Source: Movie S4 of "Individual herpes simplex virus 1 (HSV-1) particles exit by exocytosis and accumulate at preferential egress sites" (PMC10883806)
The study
The authors built a recombinant HSV-1, IH02, with two fluorescent tags: a red capsid tag (mRFP-VP26) and a pH-sensitive green tag on envelope glycoprotein M (gM-pHluorin). They use live microscopy to follow virus particles leaving infected cells.

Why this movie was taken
It is part of the long-term imaging of Vero cells (African green monkey kidney epithelium) inoculated with HSV-1 IH02 at high multiplicity. Single panel, laser scanning confocal, 60x objective, drift-corrected. Magenta is mRFP-VP26 (capsid protein); the authors take its presence in a nucleus as a sign of active viral replication in that cell. The grey image appears to be transmitted light, showing cell outlines; no green channel is evident. Stated timing: one image every 60 s, from 11 to 18 h post-infection. The file's frame count does not match this exactly and some frames are repeats, so time per frame is uncertain. No clock or scale bar is visible in the frames checked.

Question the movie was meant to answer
How is the capsid signal distributed within and among neighbouring cells, and does this change over the hours filmed?

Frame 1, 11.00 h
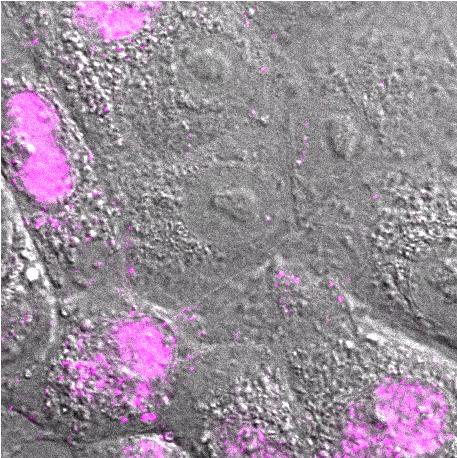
HSV-1 builds its capsids in the nucleus of these Vero cells, and mRFP-VP26, a late protein on the capsid's outer surface, reports both that synthesis and where the product goes. From other work, filled capsids bud through the nuclear envelope, acquire tegument and a final envelope on cytoplasmic membranes, and travel in vesicles to the plasma membrane for release. The movie follows how this traffic is distributed within and between neighbouring cells.

By 11 h, infection is well advanced but uneven. Cells along the left and lower parts of the monolayer have nuclei filled with VP26, and several also carry puncta among the granular organelles beside the nucleus, as expected if capsids have left for the cytoplasm. In contrast, the broad, flat cells in the centre have nuclei with clear nucleolus-like structures but no detectable VP26, despite the high-multiplicity inoculum. They may have escaped infection, be blocked or simply lag behind.

Sparse puncta nevertheless lie over these cells, some in a line that probably follows a cell border, and a small cluster sits near a cell margin below them. These could be particles released by productive neighbours, leftover inoculum or capsids gathering for exit; one frame cannot distinguish these, nor single virions from aggregates.

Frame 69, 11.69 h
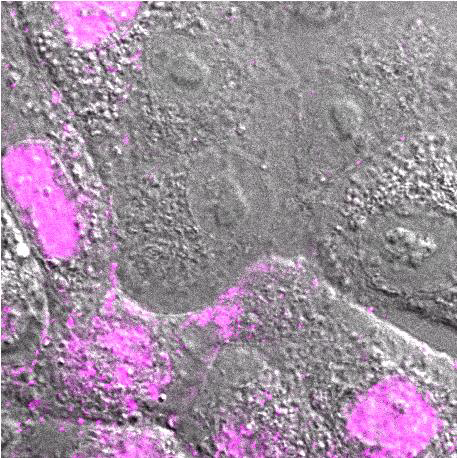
Capsids are now collecting at the borders of the productive cells. Where the lower-left cell meets its neighbours, a few scattered VP26 puncta first become a compact patch at the contact, which then lengthens and spreads along the curved margin by 11.69 h. A second, weaker file thickens along the left cell's border with the flat central cell. In other work, HSV-1 particles often leave at preferred patches of plasma membrane, especially near cell contacts, and can stay stuck there. Directed vesicle delivery with retention at the surface is therefore likely, but VP26 alone cannot separate released virions from capsids still inside, nor show which cell supplied them.

The lower-left nucleus loses its distinct outline as puncta crowd around it, consistent with continued export, though a shift in focus could contribute. The flat central cells' nuclei remain VP26-negative, so proximity to these deposits has not yet produced detectable late expression. The earlier line of puncta over them has faded, so it was not a lasting deposit in this plane.

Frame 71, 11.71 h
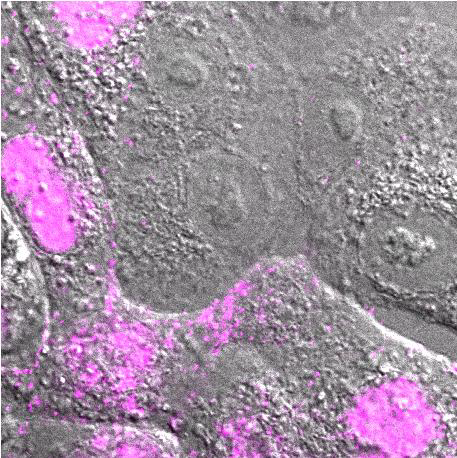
Capsids inside the productive cells are being reshuffled while those at the cell borders largely hold their places. In the lower-left cell, VP26 clumps around the poorly outlined nucleus regroup between frames, and an arc of puncta on one flank disperses or leaves the plane. That fits vesicles and capsids moving on microtubules among shifting organelles, though a small focus change could contribute.

By contrast, the file at the left cell's junction with the flat cell remains, and the patch on the curved margin stays in the same region but now resolves into separate puncta. This favours many particles held or tethered at the border over one large aggregate, but shows no clear net delivery. A smooth, VP26-free dome beside this patch is probably the organelle-poor end of the lower-central cell. That cell's granular cytoplasm behind the dome carries VP26 too, so it may also supply the border.

The flat cells' nuclei remain VP26-negative, as expected over so short an interval.

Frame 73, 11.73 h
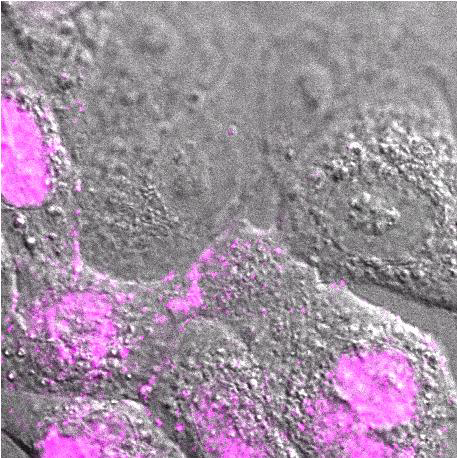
The virus-laden cell borders keep their capsids through a jump that shifts the field and focal plane, and probably skips more time than the label implies. The VP26 patch on the curved margin is now denser and bends inward. A sparse trail of puncta continues from it around the smooth, organelle-poor end of the lower-central cell, apparently following that cell's contact with the lower-left cell. This strengthens the case for retention at a cell-cell contact, probably with further delivery, although refocusing could bring more of the deposit into the plane. The file beside the flat cell also persists, as expected of tethered particles rather than vesicles in transit.

In the lower-left cell, VP26 now surrounds a granular, weaker centre. This could be capsids crowded around the nucleus or a different slice through it. Perinuclear VP26 near the lower-right nucleus was largely outside the earlier field, so it is not evidence of new export.

The flat cells' nuclei still show no VP26, but those now blurred are weak evidence; the sharply focused right-hand nucleus is more convincing.

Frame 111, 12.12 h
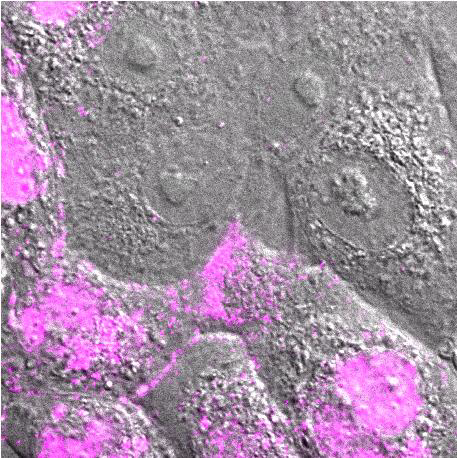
Virus is now building up at cell contacts faster than it leaves them. The VP26 patch on the curved margin first changes shape and loosens into puncta, then from about 11.9 h fills in and spreads into a broad wedge reaching the tip where the productive cells meet the flat ones. The area holding VP26 more than doubles between 11.75 and 12.12 h, mostly after focus has recovered, so refocusing alone is unlikely to explain it. Sustained delivery to a preferred exit site, with particles retained there, fits best, although the moving cell edge may also gather or spread them.

The sparse trail beside the lower-central cell has consolidated into a thin line along its contact with the lower-left cell. A slit that had opened between the upper productive cell and the right-hand flat cell closes as the flat cell's edge advances across it, so this contact is remade while its cells stay motile.

VP26 also crowds the lower-left cell's cytoplasm on the side facing these contacts, probably capsids in assembly or transit. The flat cells' nuclei, now sharp, remain VP26-negative, so bordering this deposit has not yet brought detectable late expression.

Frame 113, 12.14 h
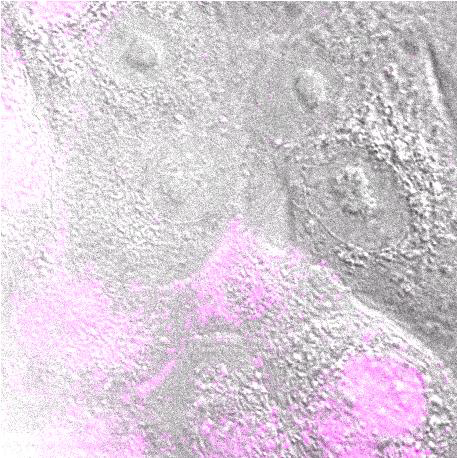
The virus deposits at cell contacts hold their places over this short interval. The wedge still reaches the tip where the productive cells meet the flat ones, and the line beside the lower-central cell persists, as expected of particles retained at a contact rather than vesicles passing through. The paler VP26 in the left and lower-left cells and the looser look of the wedge are not evidence of capsid loss or redistribution, because overbright transmitted light washes the signal out there.

Organelles around the right-hand flat nucleus keep nearly the same arrangement, so little time has passed and no rapid remodelling is under way in that cell. Its nucleus remains clearly VP26-negative, still without detectable late expression. The central flat nucleus is too washed out to judge.

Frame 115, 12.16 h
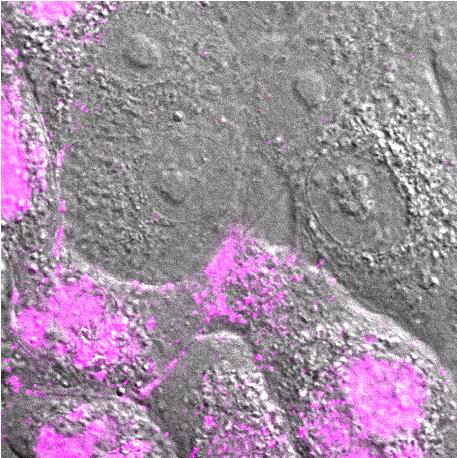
The productive cells have kept their capsids, and virus is still held at several of their contacts. With transmitted light back to normal, VP26 again fills the left and lower-right nuclei at its earlier strength. The wedge is compact along its curved edge, with separate puncta among the organelles behind it. It covers slightly more area than at 12.12 h, which fits continued slow delivery but is small enough for focus to explain.

The left-hand file and the line beside the lower-central cell persist. Puncta also lie along the lower-left cell's concave edge and its contact with the cell beneath, consistent with retention at several borders, though recovered contrast may simply reveal them.

In the lower-left cell, VP26 forms irregular masses among granules with no clear nuclear outline, probably a mix of nuclear and cytoplasmic capsids. The central flat nucleus, now readable, remains VP26-negative, as does its right-hand neighbour.

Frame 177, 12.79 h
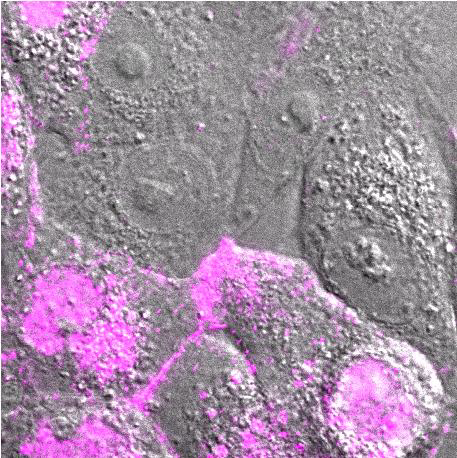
Virus deposits at the productive cells' contacts are joining into a continuous network. The line beside the lower-central cell thickens and lengthens until, by about 12.48 h, it meets the base of the wedge; the wedge meanwhile fills in, and its tip sharpens into a point. Growth over several frames without retreat fits continuing delivery and retention, although shifting cell edges may also gather particles. A new file of puncta also marks the upper-left cell's border with the flat cell.

In the lower-left cell, a rounded VP26-filled nucleus now separates from a granular mass beside it, probably capsids in cytoplasmic assembly or transit.

Over the flat cells, a VP26 patch appears faintly at about 12.36 h, becomes compact by 12.6 h, then within a few frames is drawn out into streaks by 12.79 h. This mobile material is probably surface-bound virus or debris, since their nuclei remain VP26-negative. The right-hand flat cell's nucleus migrates steadily toward the productive cells, its organelles massing behind, so that cell is still actively remodelling.

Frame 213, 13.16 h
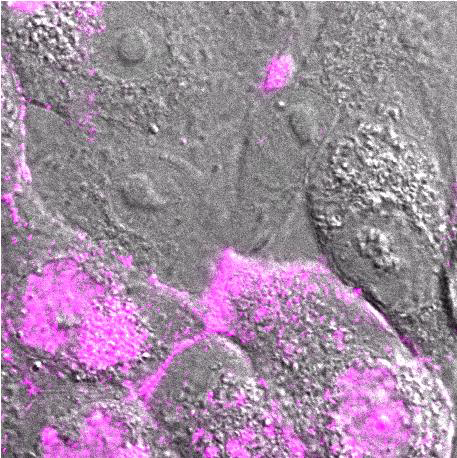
The main contact-site deposit is now spreading along the cell edge. By 13.16 h, VP26 reaches from the wedge across more of the productive cell's free margin facing the flat cells, and an isolated clump appears at its contact with the right-hand flat cell. Puncta among the organelles behind the wedge keep regrouping, as expected if capsid-bearing vesicles supply this edge, although their net direction is unclear. The lower-left cell's border also gains a file running into the wedge.

Retention is not equally stable everywhere. The left cell's file shifts with that margin, probably because its particles are tethered there, while the upper-left file has thinned, through particle loss or refocusing.

Over the flat cells, the streaks gather into one compact, persistent patch near the upper end of a line that looks like their shared border. Virus swept together by moving membrane is a plausible explanation. Their nuclei remain VP26-negative, and the right-hand nucleus has stopped advancing toward the productive cells.

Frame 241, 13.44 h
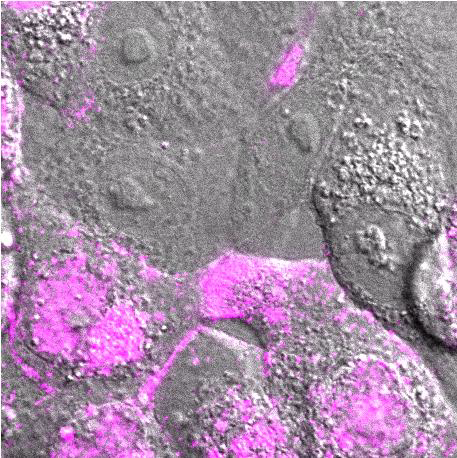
The productive cells are changing shape around their virus deposits, and the network linking those deposits is starting to break. From about 13.35 h, a smooth VP26-negative crescent widens between the wedge and the lower-central cell, probably as that cell's margin retracts. The wedge stays with the cell above and becomes a denser, sharp-edged block, suggesting that its particles are attached to or inside that cell. Contraction could compact them without new delivery. The line along the lower-central cell persists, but the lower-left cell's file into the wedge fades, so retention there was less stable.

A rounded cell with VP26 near its margin pushes against the right-hand flat cell. Rounding is a common HSV-1 cytopathic effect, though crowding could contribute. Capsid clumps now dot more of this flat cell's contact with the productive cell below.

The patch over the flat cells elongates into a spindle with a faint trail, probably virus or debris drawn along moving membrane. Their nuclei remain VP26-negative.

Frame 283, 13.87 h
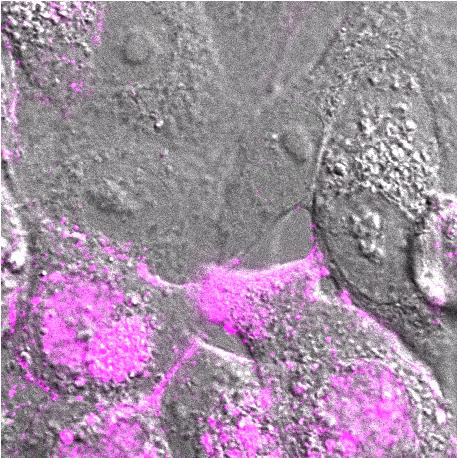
The productive cells are pulling back under tension, and virus stays where their edges remain anchored. The upper productive cell's free margin bends from nearly straight into a concave arc, as expected of a contractile edge held at its ends. VP26 concentrates at the corner still attached to the right-hand flat cell and extends a short way along that cell's border. By 13.80 h a small VP26-negative gap opens just below this corner, so the contact is peeling apart while particles stay with the attached parts. Capsids probably collect here through both tethering and gathering by the moving edge; new delivery is not needed.

The wedge loses its sharp outline and puncta spread just beyond its upper edge, perhaps on thin membrane processes.

Over the flat cells, the spindle stretches at 13.51 h, then is nearly gone by 13.58 h, leaving faint streaks, although the surrounding cells stay in focus. The material itself has therefore probably dispersed or lifted out of the plane with the membrane that carries it. The flat cells' nuclei, including the right-hand one, remain VP26-negative.

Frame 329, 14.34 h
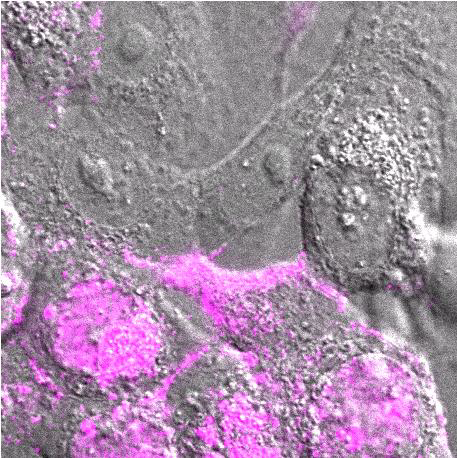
The flat cells are losing contact with one another and with the productive cells, and virus stays where membrane still holds it. The central flat cell's margin draws up into a thick, concave free edge from about 13.99 h, leaving a widening, organelle-free zone on the side toward the upper-left flat cell, either bare or covered by a very thin sheet. A VP26 patch regains signal there beside a thin strand, probably a retraction fibre carrying surface-bound particles.

The right-hand flat cell's nucleus and organelles meanwhile draw into a compact, thicker body, and from about 14.02 h a gap opens along its lower contact with the productive cell, clear by 14.26 h. VP26 clumps there have joined into a file that remains on the productive cell's margin, so these particles are held mainly by that cell. The smaller gap below the corner closed by 14.02 h, so peeling there was temporary. Contraction could be early cytopathic rounding or loss of anchorage; this nucleus is still VP26-negative.

The wedge spreads along the upper margin toward the lower-left cell, bridging their deposits, probably through edge movement as well as any delivery. A VP26-bearing spike above it supports particles on thin membrane processes.

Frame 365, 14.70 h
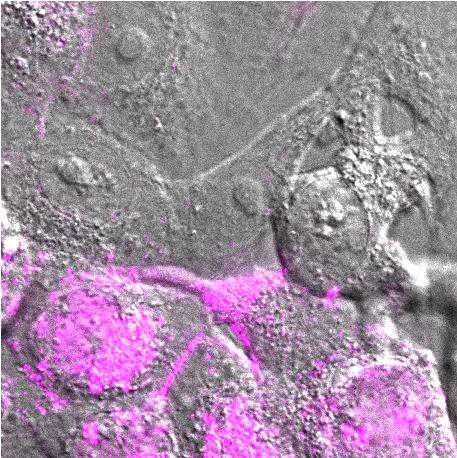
The right-hand flat cell is collapsing into a rounded body, still without detectable VP26 in its nucleus. Contraction was gradual until about 14.52 h, then the nuclear region bulges out and its organelles pull into a separate mass, with openings between thin strands from 14.64 h. These are probably retraction fibres left as adhesions fail. Its nucleolus-like bodies persist, arguing against mitotic rounding; early or stalled infection, or another injury, remains possible.

As this body shifts onto the productive cell's margin, the VP26 file there shortens, then becomes one compact clump at their contact by 14.64 h. Gathering by moving membranes explains this better than new delivery. The separation I described was therefore only partial.

The wedge's VP26 is drawn into a smooth band along the lower-left cell's upper edge, while a second file emerges along the lower-central cell's contact with the upper productive cell. The older line there straightens, suggesting tension on retained particles. The patch over the flat cells thins to streaks; their nuclei stay VP26-negative.

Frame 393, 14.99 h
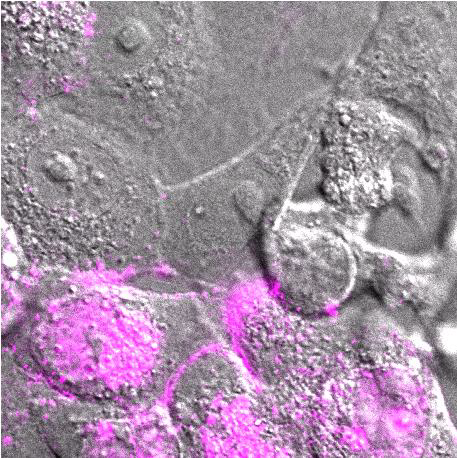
The right-hand flat cell is pulling itself apart into linked lobes as it rounds up, with no detectable VP26 in its nuclear region. That region shrinks steadily into a smooth sphere, while the organelles ball up separately by 14.90 h, joined to it by taut strands. Strong cortical contraction with failing adhesion fits; early infection or another injury could drive it. Its nucleolus-like bodies lose definition after 14.80 h, through condensation or defocus, so my argument against mitosis is weaker, though no chromosomes are visible.

VP26 marks two grips on this cell: the older clump persists, and a second condenses from 14.85 h where the sphere presses on the wedge. Gathering of virus at a tightening contact is likely.

The wedge draws back into a rounded flank of the upper productive cell, while its band beside the lower-left cell splits around a VP26-poor opening. The lower-central cell's line bows into an arch over its rounding end and meets the neighbouring file, so retained particles follow the membrane and the tension I suggested was short-lived.

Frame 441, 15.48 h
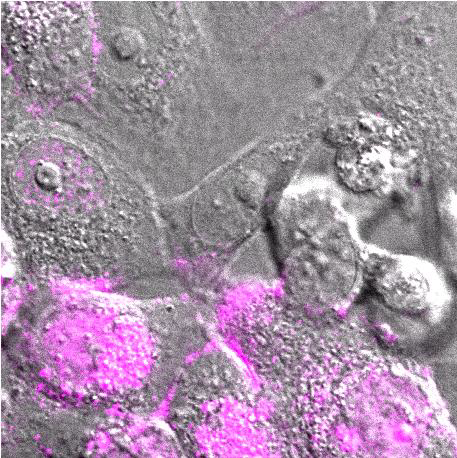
A flat cell that had shown no capsid protein has now entered late infection. In the nucleus just above the lower-left productive cell, VP26 puncta emerge from about 15.15 h and multiply steadily to 15.48 h. They fill the nuclear outline but spare the nucleolus-like body, so they are probably capsid assembly sites rather than virus lying on top. That body meanwhile rounds from a lumpy mass into one compact sphere, consistent with infection remodelling the nucleus. Two origins fit. The adjoining deposits began to grow more than three hours earlier, and in this study's earlier-stage movie of Vero cells nuclei already hold VP26 at about 4 h, so infection from a productive neighbour is possible on time alone. Delayed infection by the inoculum would look the same.

The neighbouring flat nucleus remains VP26-negative. Between it and the wedge, puncta gather on a fan of membrane by 15.48 h, probably drawn along cell processes.

The collapsing cell's organelle mass repeatedly divides and rounds, while a side lobe swells, suggesting blebbing. VP26 at its lower grip diminishes, and the arch over the lower-central cell breaks up, so these deposits are not permanent.

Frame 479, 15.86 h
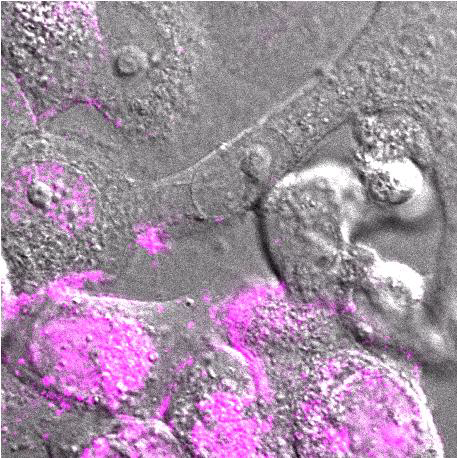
The newly infected cell is accumulating more capsid protein. VP26 in its nucleus thickens from separate puncta into denser, merging patches while still sparing the nucleolus-like body, as expected of sustained late expression and capsid assembly. Its VP26-negative neighbour is still not at that stage.

Virus is also being carried between contacts. The puncta on the membrane fan condense into one clump by 15.61 h, tethered to the productive cells by thin strands. The clump then travels toward the newly positive cell, trailing a strand that thins as a smooth gap opens behind it. Retracting membrane pulling surface-bound particles along is the likeliest cause; whether any enter a cell cannot be seen.

The upper-left cell's lower border bends into a concave arc lined with VP26 from about 15.73 h, so its margin also retains virus as it reshapes.

The collapsing cell keeps blebbing without detectable nuclear VP26. The clump below its side lobe breaks into a sparse file after 15.73 h as that lobe shifts, so particles there are spread as well as gathered.

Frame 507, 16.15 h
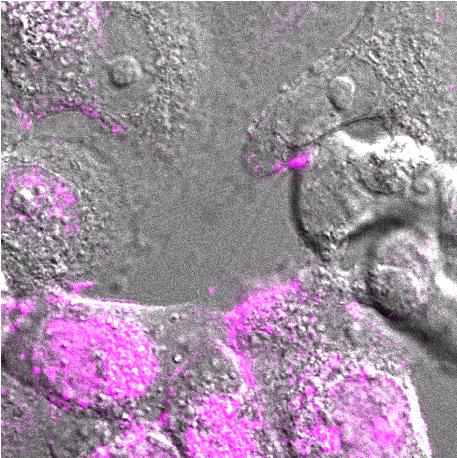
The central flat cell has lost its hold on the cells to its left and recoiled, taking virus with it. From 15.86 to 16.06 h the VP26 clump reverses and creeps toward the collapsing cell. By 16.10 h the stretched end of the flat cell has shortened abruptly into a blunt lobe, its nucleus has shifted the same way, and the clump sits where it touches the collapsing cell. The newly infected cell draws back in the opposite direction, so a contact under tension probably gave way. The openings on either side of the lost contact now run together, leaving a broad organelle-free space.

The clump was therefore tethered mainly to the flat cell. By 16.15 h it narrows at its new contact, with puncta trailing around the lobe. Such recoil can move virus far faster than the earlier creep, but entry is not shown.

The flat cell's nucleus is still VP26-negative, so detachment preceded detectable late expression. The newly infected nucleus stays positive. A rounded body overlapping the collapsing cell's lower lobe carries VP26 puncta by 16.15 h, so it is probably a separate infected cell rather than a bleb.

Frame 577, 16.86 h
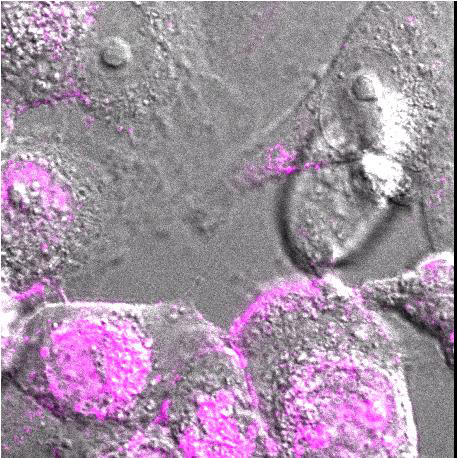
The collapsing cell is pulling its parts together between two virus-rich grips. Its organelle mass gathers toward the central flat cell, while its lower end, first stretched into a neck, shortens to a point on the wedge by 16.86 h. A VP26 spike rises from the wedge toward this foot at 16.27–16.38 h and then subsides, as expected of particles pulled by membrane under tension.

The rounded, VP26-bearing cell beside the lower lobe moves away from 16.27 h, drawing out a granular bridge to the foot that gives way by 16.63 h. Two contracting cells therefore remained adherent here until tension parted them.

The flat cell re-spreads its recoiled lobe into a thin sheet. The VP26 clump stretches into a streak, then breaks into beads along the crease between the two cells and a looser patch by 16.86 h, so virus is spread as the contact shears. The flat nucleus shows no clear VP26, though overlapping organelles now obscure it; the newly infected nucleus remains positive.

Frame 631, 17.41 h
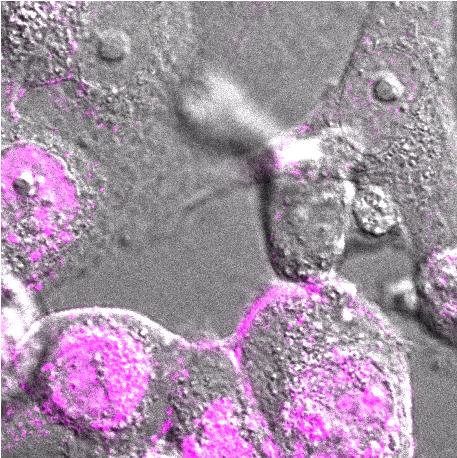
The newly infected cell's capsid protein now extends beyond its nucleus, as expected if export has begun. VP26 fills its nucleus more evenly by 17.41 h, around a smaller-looking nucleolus-like body, and clumps in the adjacent cytoplasm increase several-fold from about 17.2 h, roughly two hours after nuclear VP26 appeared. Over the same period the deposit at this cell's contact with the lower-left productive cell disappears as the two part. Some clumps could therefore be old contact virus drawn back with the margin, so export is likely but not shown.

The collapsing cell remains unstable. Its refractile mass slides off the central flat cell's nucleus, a large lobe bulges out of the focal plane by 17.04 h, and a granular ball rounds up on the other side, as expected of cortical contraction with failing adhesion. The VP26 clump is gathered at the base of the bulging lobe as membranes close around it.

The uncovered flat nucleus shows sparse, weak VP26 puncta by 17.41 h, possibly early expression or overlying particles.

The lower-left productive cell domes upward as its VP26-bearing tether disappears, and the rounded cell at the far right withdraws its neck, consistent with advancing cytopathic rounding. The wedge's virus stays on its margin.

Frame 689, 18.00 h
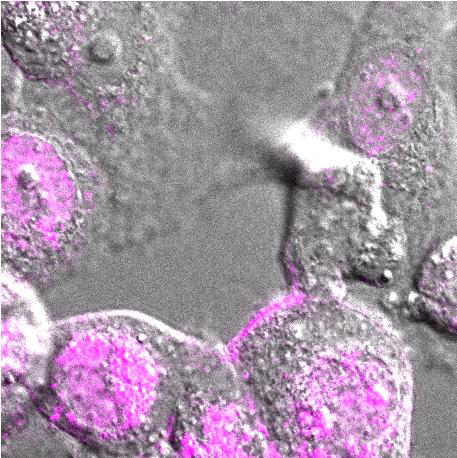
The central flat cell has now also entered late infection. The sparse VP26 puncta in its nucleus multiply from about 17.51 h, and by 17.81 h they fill the nuclear outline while sparing the nucleolus-like body, as in the first late cell a little over two hours earlier. The weak signal at 17.41 h was therefore probably genuine early expression. The clump that reached this cell at its recoil arrived little more than an hour before that signal, too recently to be the likely source; delayed infection from the inoculum, or spread from virus lying over or beside it since about 12.4 h, fits better. The upper-left flat nucleus stays VP26-negative despite nearby deposits.

The collapsing cell reels its granular ball back on a thickening strand, and the two rejoin by 18.00 h as its blurred lobe shortens, so contraction can re-gather its fragments. VP26 remains at that lobe's base, at the lower grip and on the wedge until the final frame, where much of the signal pales together, so a focal change is likelier than loss.

In the first late cell, cytoplasmic clumps persist without a clear further increase, leaving export unproven.

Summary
HSV-1 assembles capsids in the nucleus, exports them to cytoplasmic membranes for envelopment, and sends particles to the cell surface. mRFP-VP26 reports capsid protein along this route, but not envelopment or release. At 11 h, several Vero cells had VP26-filled nuclei and cytoplasmic puncta, while flat neighbours had none in theirs. From about 11.4 h, VP26 built up at the productive cells' contacts, growing by 12.1 h into a large wedge and levelling off near 13 h, probably through directed delivery and retention; other work in Vero cells finds HSV-1 gathering at preferred sites such as adherent corners and cell junctions (PMC11406995). From about 13.4 h, contracting cells reshaped these deposits: margins bent, contacts peeled, and virus was gathered, spread or carried along. From about 14 h the right-hand flat cell collapsed and stayed unstable to the end, while an organelle-free opening widened between the other flat cells. One flat nucleus gained VP26 from about 15.15 h and filled steadily. The central flat cell recoiled near 16.1 h, and its nucleus became weakly positive near 17.4 h and clearly so by 17.8 h. By 18 h, the productive cells were domed and the wedge had become a band along one cell's edge. Times are approximate because frame spacing is uncertain and the field jumps once, at 11.73 h.

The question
Partly answered. Within productive cells, VP26 occupies the nucleus, the granular cytoplasm and the cell contacts. The contact pool changes conspicuously, from a few puncta at 11.00 h to a wedge at 12.14 h, a dense block with a loaded corner at 13.87 h, and a marginal band at 18.00 h. Among neighbours, VP26 is uneven and comes on late in some cells: the first flat nucleus is positive at 15.48 h and the central one at 18.00 h, while the upper-left flat nucleus stays negative. This redistribution is clear. The movie does not show which cell supplied each deposit, whether particles were enveloped or released, or whether late-positive cells were infected by neighbours. Timing does not decide this: the study's earlier-stage movie shows nuclear VP26 at about 4 h, so both spread and delayed infection by the inoculum fit. The central nucleus was also partly hidden for a time.

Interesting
Cell mechanics may move virus between contacts. A clump near the central flat cell crept one way, reversed, then jumped with that cell's recoil (15.5–16.15 h). Movement with membrane is fairly certain; any role in spread is a guess. Inhibiting myosin, with a surface label for virions and an entry assay, would test it.

The right-hand flat cell collapsed without detectable nuclear VP26. Early or blocked infection, or injury unrelated to virus, could explain this. The collapse is certain, its cause unknown. An immediate-early reporter such as ICP4, a death marker and uninfected controls would separate these.

The first late-positive cell's nucleolus-like body compacted into a sphere as VP26 appeared, suggesting nucleolar remodelling alongside late replication. HSV-1 is known to redistribute nucleolar proteins (PMC3019417). Confidence is low: the upper-left flat nucleus has a rounded body without VP26, and the central one was already compact before its VP26 appeared. Live imaging of a nucleolar marker with VP26 in many cells, with and without a viral DNA synthesis inhibitor, would test the timing.

